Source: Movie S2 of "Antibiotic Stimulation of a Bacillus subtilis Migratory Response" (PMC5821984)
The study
The authors grow Bacillus subtilis on agar near Streptomyces species, or with compounds these make, including antibiotics, and examine how the B. subtilis population grows and behaves on the surface.

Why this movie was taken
It compares B. subtilis on plain medium with B. subtilis on the same medium containing pure chloramphenicol, an antibiotic that targets the ribosome. Two whole agar plates are shown side by side: A (left), no chloramphenicol; B (right), 0.3 µg/ml (about 1 µM) chloramphenicol mixed into the agar. The strain is not named in the caption; it is probably wild-type NCIB 3610, on GYM7 agar (normally 1.5% agar). There is no fluorescent marker; these are ordinary colour views of the plates. Culture was for 72 h at 30°C. No clock is printed and the frame interval is not stated; about 73 distinct frames would suggest roughly 1 h each. Each plate is 8.4 cm across; there is no scale bar.

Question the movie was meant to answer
Does this amount of chloramphenicol in the medium change how a B. subtilis population grows, looks or spreads on agar over time, and if so, how?

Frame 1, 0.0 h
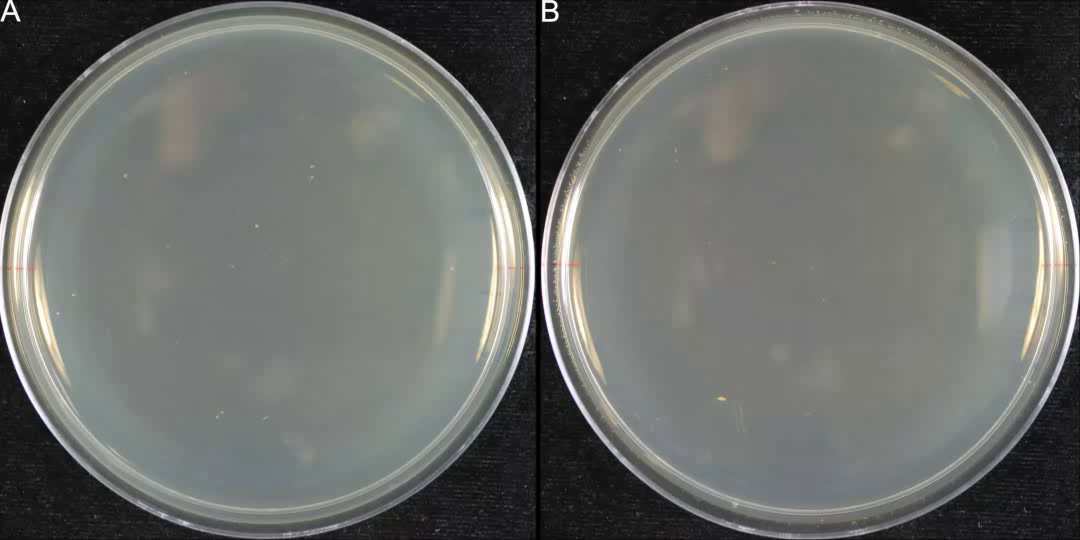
The bacteria on both plates are still too few to see: the agar is clear, with no recognisable colony or film, so any inoculated *Bacillus subtilis* cells are below visible density and probably in lag, building ribosomes and enzymes before dividing. The scattered specks cannot be identified as colonies, and the frame does not reveal where the cells were placed.

*B. subtilis* is a rod-shaped, spore-forming soil bacterium. From other work, cells on a surface divide into a dense colony and split their labour: some make flagella, some secrete surfactin, a lipopeptide that wets the surface, and others make the polysaccharide and TasA protein matrix that wrinkles a colony and holds it together. The population can therefore stay put as a biofilm or expand by swarming or sliding, although firm agar usually restrains flagellar swarming.

Chloramphenicol binds the peptidyl-transferase centre of the 50S ribosomal subunit and stalls protein elongation. About 1 µM is probably below the dose that stops growth, so the treated cells should make protein more slowly rather than die. The comparison asks whether this stress merely delays and shrinks the colony, or also shifts the cells' regulation toward a different form or way of spreading. Neither plate yet shows a difference in growth.

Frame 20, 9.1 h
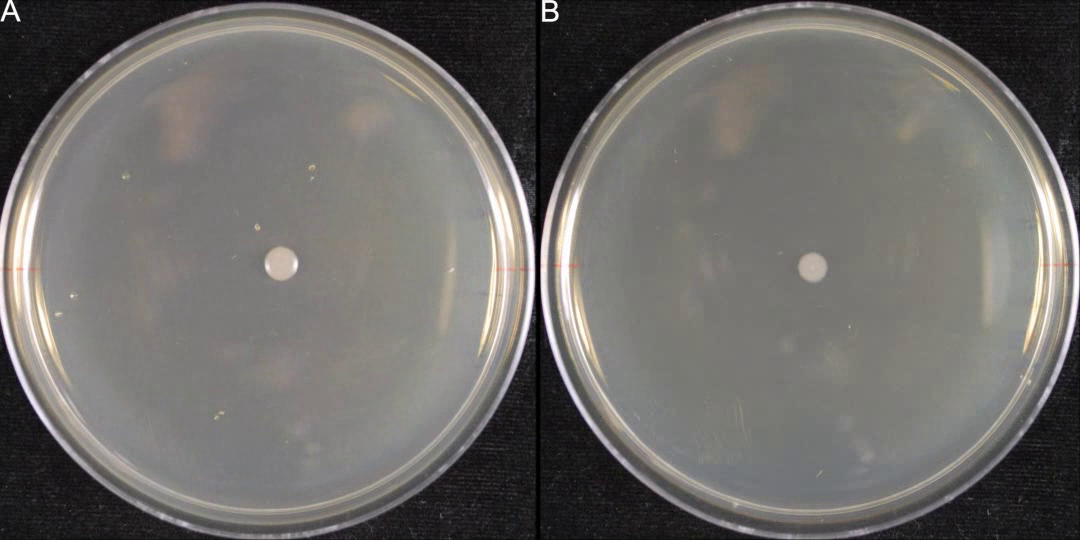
The founding cells on both plates have left lag and are multiplying where a central drop was evidently placed, but the chloramphenicol-treated population builds biomass more slowly. On plain medium a faint disc, perhaps only the drop's footprint at first, becomes a dense, opaque colony between about 3 and 5 h. The treated disc is still translucent at 6 h and looks opaque only by about 7.6 h, a delay of roughly 2–3 h on a clock that brings a new image only every 1.4 h.

The cells clearly survive this dose. Partial ribosome blockage probably slows their protein synthesis and so lengthens each division cycle; in later work 1 µM cut amino-acid incorporation by only about 7% within five minutes (PMC10983992). A longer lag or fewer founding cells could look similar, though the two discs start equally wide, a little over 4 mm at about 5 h.

Once dense, the untreated colony pushes outward steadily, to about 5.4 mm by 9 h, with a glossy, raised edge. The treated colony reaches about 4.7 mm, flatter and duller, and covers about three quarters of the untreated area. These small, round colonies fit expansion by growth; neither shows wrinkles or rapid spreading, so the drug's visible effect so far is delay.

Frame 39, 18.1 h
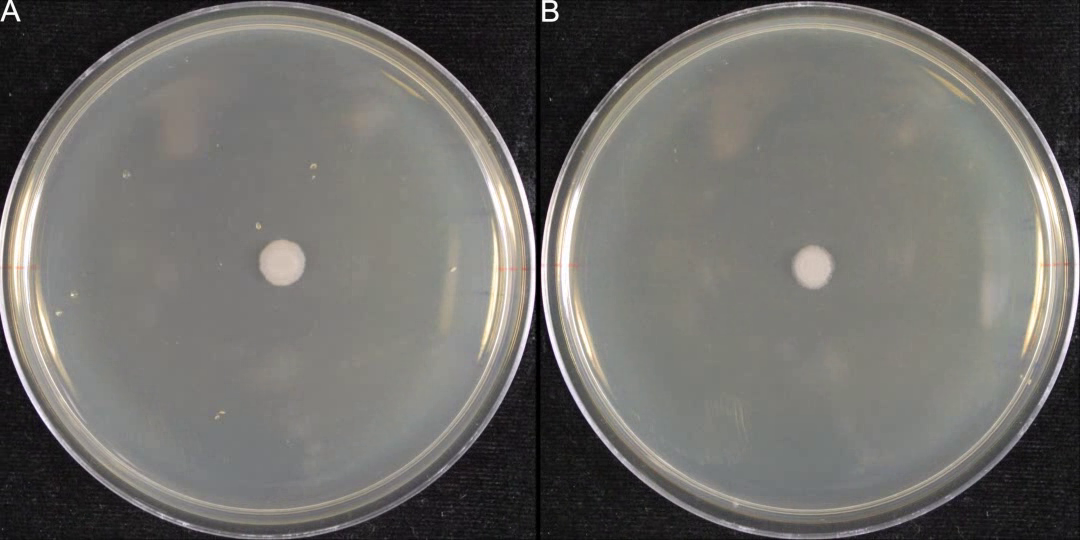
Both populations are expanding as compact colonies, and the chloramphenicol-treated cells now roughly keep pace with the untreated ones. The untreated colony widens from about 5.4 to 7.3 mm and the treated one from about 4.7 to 6.6 mm, so by the labels each edge advances only about 0.1 mm/h. That is slow enough for division at a fed rim to push cells outward. In other work, swarming on softer agar moves far faster, about 1 mm/h in one strain (PMC4616241).

Measured by size, the treated colony's lag first stretches to about 4 h near 14 h, then shrinks to about 3 h by 18 h, as its area recovers from about 75% to 82% of the untreated one. Its edge advances slightly faster after about 15 h and becomes softer and scalloped, perhaps the start of a change in behaviour, but the difference is small.

The untreated colony loses its wet gloss between about 11 and 15 h and turns matte. Its cells are probably making matrix and the water-repellent coat protein BslA, though surface drying could look alike. Neither colony has visible wrinkles.

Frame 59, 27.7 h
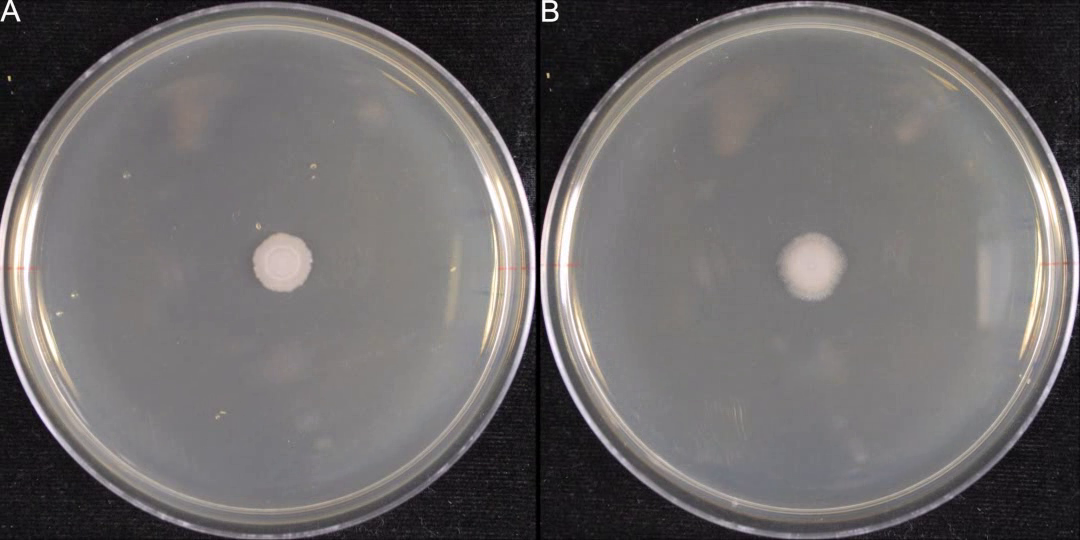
The chloramphenicol-treated population now spreads faster than the untreated one, so the drug changes how the colony expands as well as delaying its early growth. From 18 to 28 h the untreated colony widens from about 7.3 to 9.3 mm, its rim still advancing near 0.1 mm/h by the labels. The treated colony goes from about 6.6 to 10.5 mm, averaging twice that rate, and its outer edge overtakes at about 23–24 h. This strengthens the earlier hint of a change after 15 h.

From about 21 h the treated cells form a thin, feathery, translucent fringe around a dense centre, which widens to more than twice the width of the untreated edge. The untreated rim stays sharp and gently lobed, with a ring inside. Slowed protein synthesis should not speed division, so the treated cells are probably spreading into a thinner layer, perhaps by sliding on surfactin. Simple loss of matrix is a poor alternative: in sliding colonies elsewhere, mutants lacking exopolysaccharide fail to expand and *tasA* mutants expand less, while flagella are dispensable (PMC4403855). Flagellar swarming is not excluded here, but the advance is slow for it.

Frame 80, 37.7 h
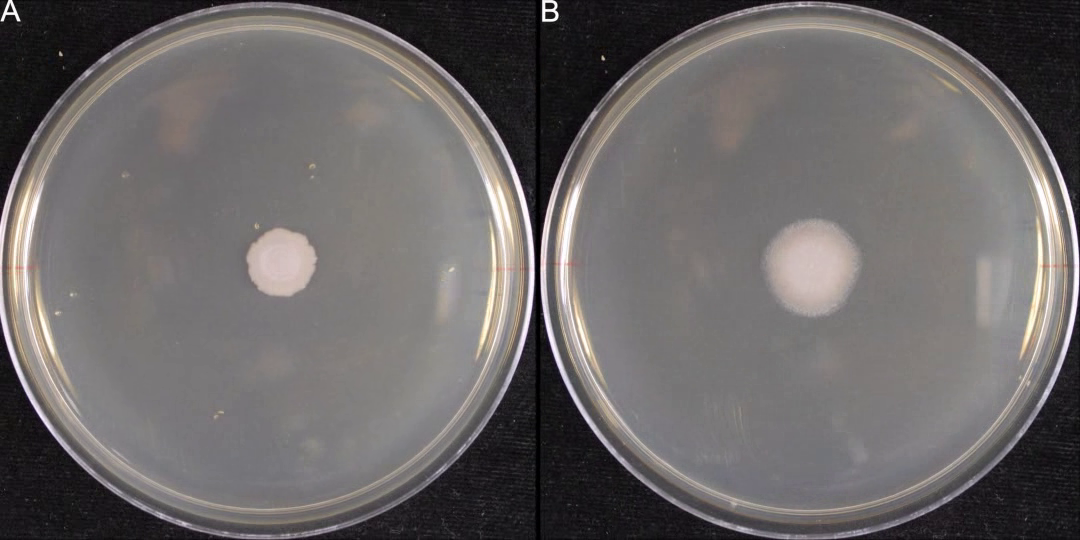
The chloramphenicol-treated population keeps expanding and speeds up slightly, so its faster spread is a sustained state rather than a brief catch-up. The treated colony widens from about 10.5 to 15.5 mm, with its edge moving by the labels near 0.21 mm/h at first and about 0.26 mm/h later. The untreated colony reaches only about 11 mm at just under 0.1 mm/h, and the treated cells now cover nearly twice its area.

The dense treated centre widens behind the finely feathered fringe, which itself broadens a little, so cells probably reach new agar as a thin layer and then multiply there. This refines the earlier thinning idea: the biomass is spreading and also filling in behind the front.

The treated front advances almost evenly as a round disc without long branches, which suits collective sliding, with growth pushing cells over a surfactin-wetted surface. In other work such fronts depend on surfactin makers easing friction while matrix makers form bundles of cell chains that push outward (PMC4403855). Such bundles could explain the feathering, but surfactin, matrix and flagella are all invisible here. The untreated rim stays sharp and lobed, as expected of a community expanding mainly by growth.

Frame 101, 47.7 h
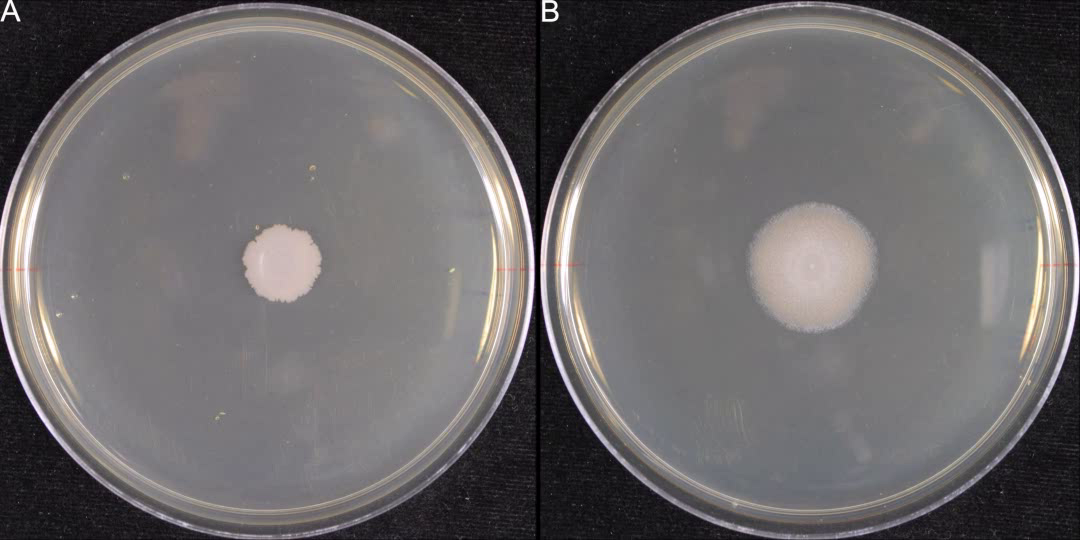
The chloramphenicol-treated population keeps spreading without slowing while the untreated one loses pace, so the two ways of expanding diverge further. The treated colony widens from about 15.5 to 20.3 mm, its edge still moving near 0.24 mm/h. The untreated colony reaches only about 12.5 mm, near 0.07 mm/h, and the treated cells now cover about 2.6 times its area.

The thin treated fringe stays narrow as it advances and the colony behind it fills in, so cells at the front are probably renewing it with fresh nutrients. The front remains even all round, without fast sectors. This argues against a few resistant mutants driving the spread and favours a response shared by most cells, such as sliding, though motility cannot be seen directly.

Faint rings and a granular texture appear in the treated centre, perhaps where older cells make matrix or sporulate. The untreated rim becomes more notched, probably as cohesive lobes grow unequally while nutrients or water run down locally.

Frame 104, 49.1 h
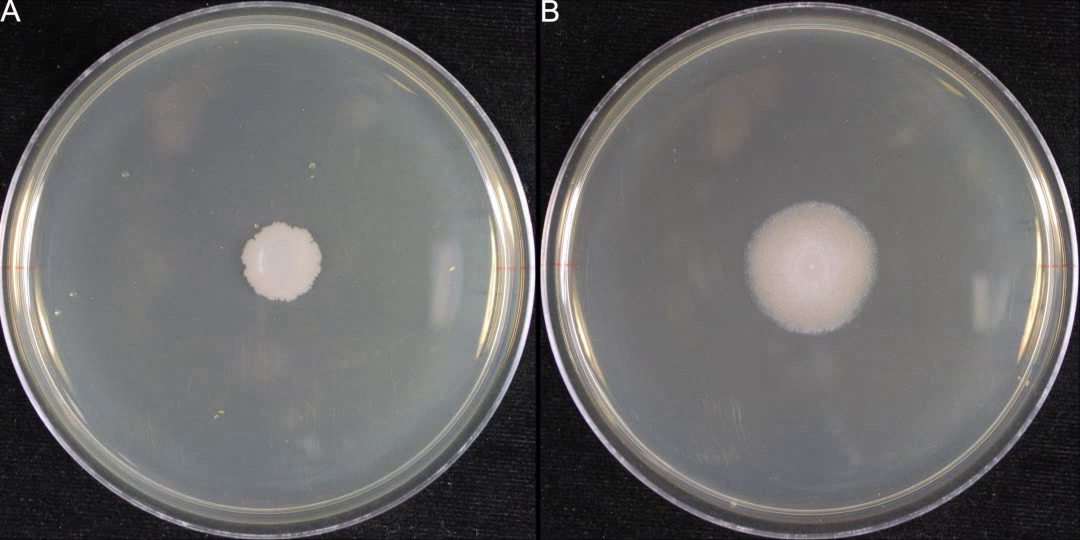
The two populations continue in their established modes, with no new event. The chloramphenicol-treated colony widens by only about 0.5 mm, to nearly 21 mm, roughly the advance expected from its earlier pace. The untreated colony gains perhaps 0.2 mm, close to the limit of what can be measured here. Most of this change appears in a single step between successive images, so a new rate cannot be read from so short an interval.

The treated cells keep their thin, feathery fringe around a dense interior, which fits a front that is still active and being filled in behind by growth. At about two days, the drug-exposed community has therefore not visibly stalled, whether or not its chloramphenicol is still intact. The untreated cells keep their compact, notched rim, probably held by matrix cohesion. The agar's changed tint on the untreated plate is a lighting shift, not a film of cells spreading outward.

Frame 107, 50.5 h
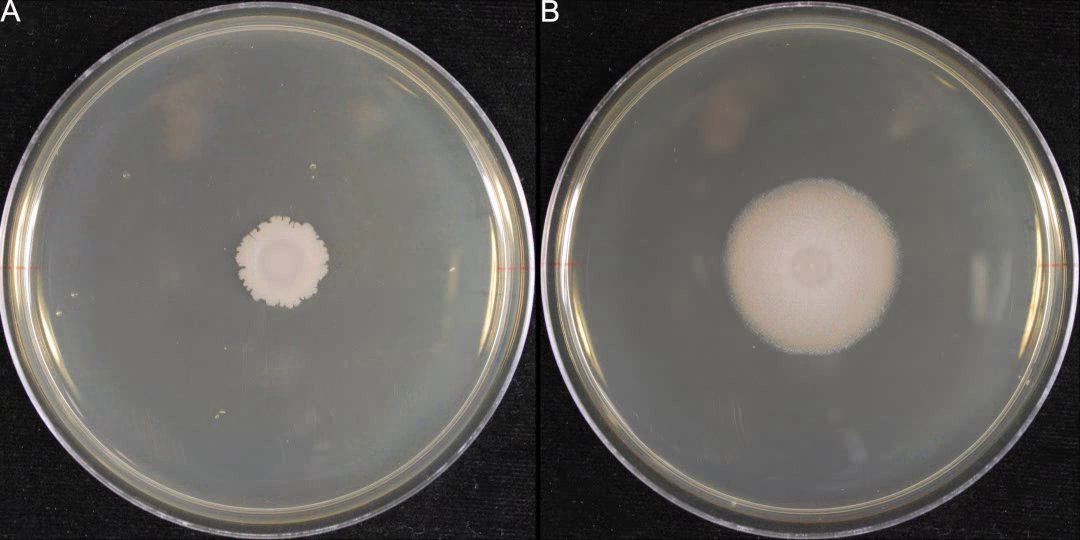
The two populations have advanced much further than a few hours of growth would allow, because the recording skips time, not because the cells burst outward. Both barely change until 50.1 h, then in one step the treated colony widens from about 21 to 27 mm and the untreated from about 12.6 to 14.7 mm. At their earlier edge speeds by the labels (about 0.24 and 0.07 mm/h), each gain needs roughly 13–14 h, and the lighting changes at the same step. The authors' companion movie of *B. subtilis* beside *Streptomyces venezuelae* jumps at the same picture, so the interruption belongs to the recording.

The chloramphenicol-treated cells still keep an even, thin fringe, consistent with sustained collective sliding and filling-in behind the front. A distinct central disc, about 6–7 mm wide, probably marks older growth from before the faster spread began, perhaps now starved or sporulating. Untreated cells form deeper marginal lobes, fitting unequal growth of a rim whose lagging stretches are left behind.

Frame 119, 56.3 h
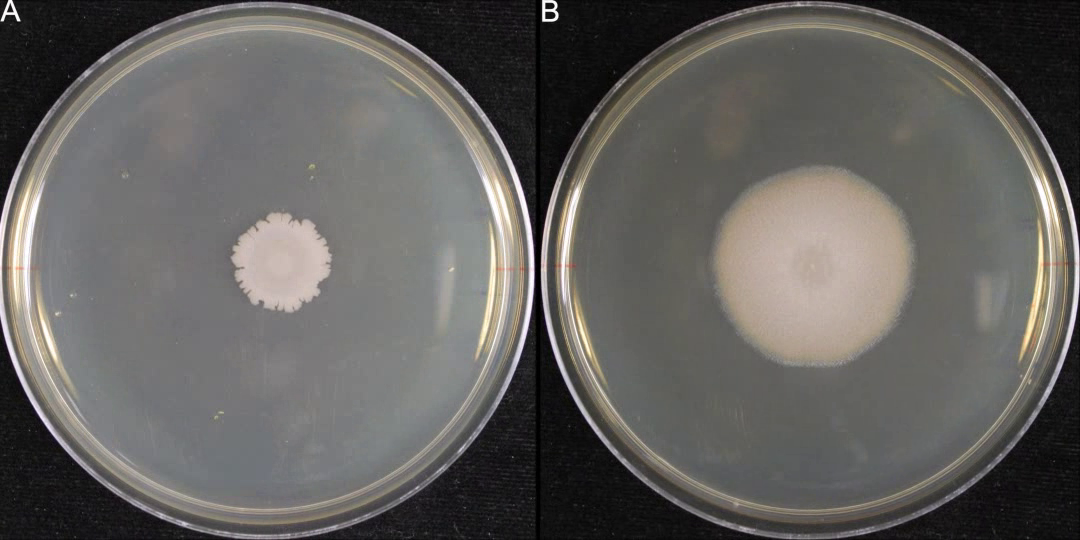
The chloramphenicol-treated population still spreads as an even front with no sign of exhaustion, while the untreated community creeps outward. The treated colony widens from about 27 to 31.5 mm and the untreated from about 14.6 to 15.7 mm, so the treated cells now cover roughly four times the area. Both edges seem faster than before, about 0.38 and 0.09 mm/h, but the advance comes in uneven steps, so the image spacing may not be steady; the roughly fourfold ratio between the edges is safer than either speed.

The treated cells keep a narrow, thin fringe with dense growth close behind, so sliding followed by filling-in remains the likeliest account. Their central disc, about 6 mm wide with a scalloped outline, resembles the colony at 15–18 h and probably preserves the boundary where spreading began.

The untreated rim's clefts persist and deepen slightly as lobes advance beside stalled gaps, probably because cohesive, matrix-bound cells cannot flow sideways to close them.

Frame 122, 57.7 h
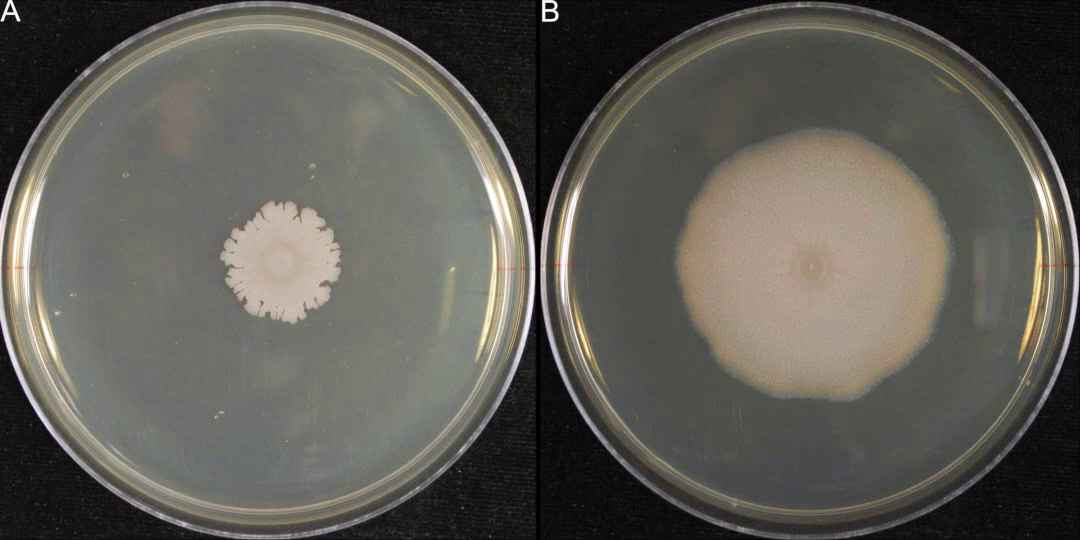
The treated population still outspreads the untreated one, but the large advance here spans another gap in recording. Both colonies barely change until 57.2 h, then in one step the treated colony widens from about 32 to 43 mm and the untreated from about 16 to 19 mm, with a lighting shift; the companion movie jumps at the same picture. At their recent label-based speeds each gain needs roughly 15–17 h, so absolute times and rates are unreliable. The edges' advance ratio, about 3.6 to 1, resembles the earlier fourfold one, and treated cells now cover about 5.5 times the area.

The treated front keeps a thin, now slightly narrower fringe but becomes gently scalloped, with shallow notches concentrated along one side, where the edge trails by about 0.5–1 mm. Cells probably still slide collectively, with local differences in wetting, nutrients or cohesion slowing parts of the rim; this qualifies the earlier picture of an even front.

Untreated lobes lengthen and their clefts deepen, supporting slow, growth-limited expansion. A few clefts already look pinched at the mouth by neighbouring lobes, so some gaps begin to be sealed from outside, though most stay open.

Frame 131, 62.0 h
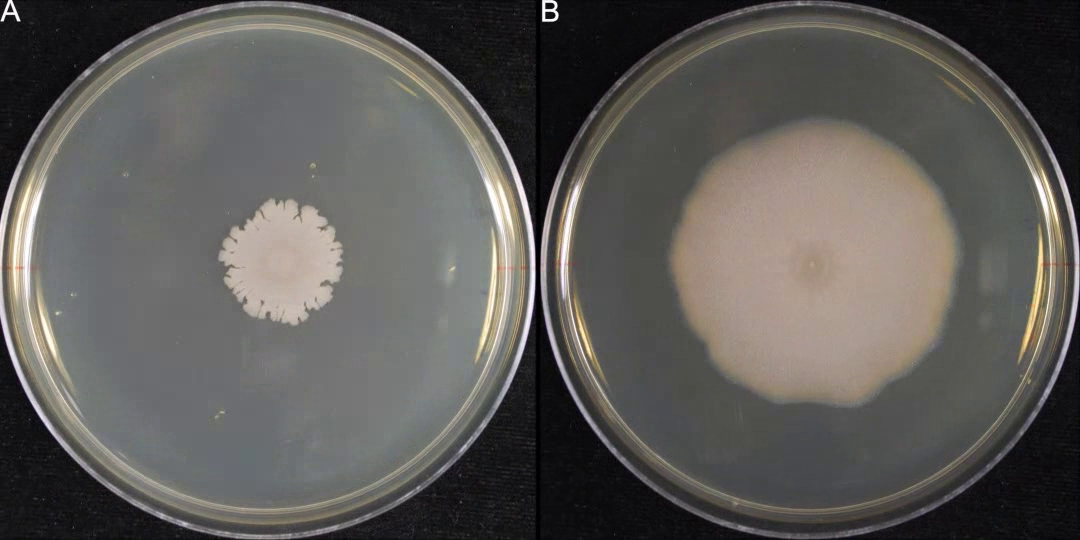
The chloramphenicol-treated population keeps spreading, with no sign of stalling even this late. Its colony widens gradually from about 43 to 45 mm while the untreated one gains less than 1 mm, to nearly 20 mm. If the labels hold here, the edges move about 0.3 and 0.1 mm/h, close to earlier estimates, which supports reading the last big jump as missing time rather than a burst of motility.

Treated cells still form a thin fringe with dense growth right behind it, so collective sliding followed by filling-in remains likely. The shallow notches stay at the same places on the rim as it advances, and one becomes sharper. Cells there probably lag because of local surface wetness or stronger cohesion, and neighbours do not flow sideways fast enough to erase the gap.

The untreated lobes creep outward beside clefts that stay open, as expected of a cohesive community expanding mainly by growth at its rim.

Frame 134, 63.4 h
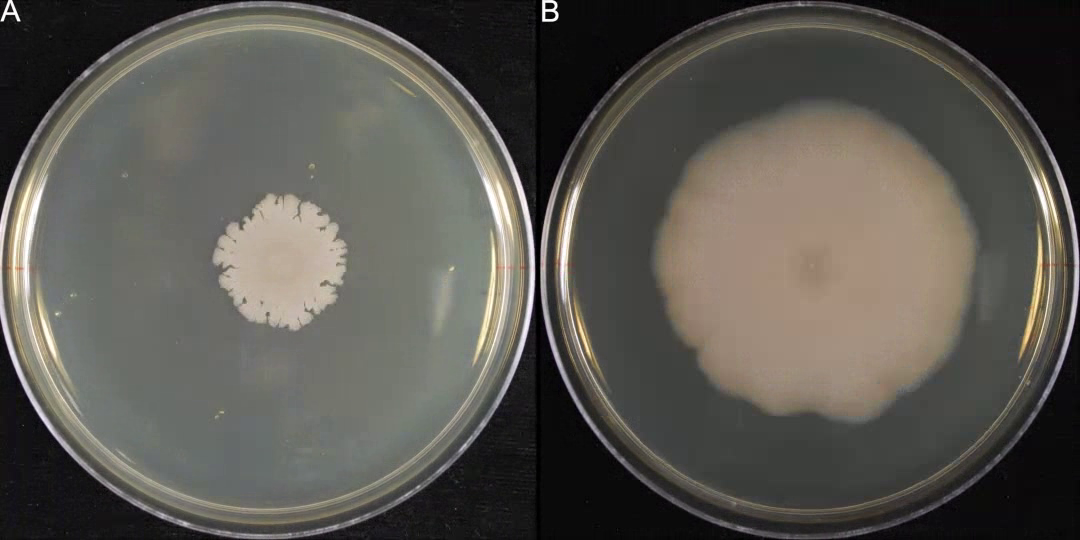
The chloramphenicol-treated population still outspreads the untreated one, with no sign of its front giving out. Both colonies hold still until 62.9 h, then in one step the treated colony widens from about 45.5 to 50.5 mm and the untreated from about 20 to 21 mm, again matching missing time of some 8–10 h at earlier speeds; the companion movie skips here too. The edge-advance ratio, roughly 3.3 to 1, is little changed, and treated cells cover about six times the area. The skipped hours cannot fit within a 72 h culture if the labels are true, so label-based edge speeds are probably underestimates by about 1.5-fold, still slow for swarming.

Treated cells keep their thin fringe, but the notches deepen where they already lay: cells there advance about 1.5–2 mm while most of the rim advances about 2.5 mm, and neighbours do not flow in to erase the lag. Local cohesion or poorer wetting is probable.

Untreated lobes advance beside their clefts, and a few more clefts narrow at the mouth, where adjoining lobes probably grow together.

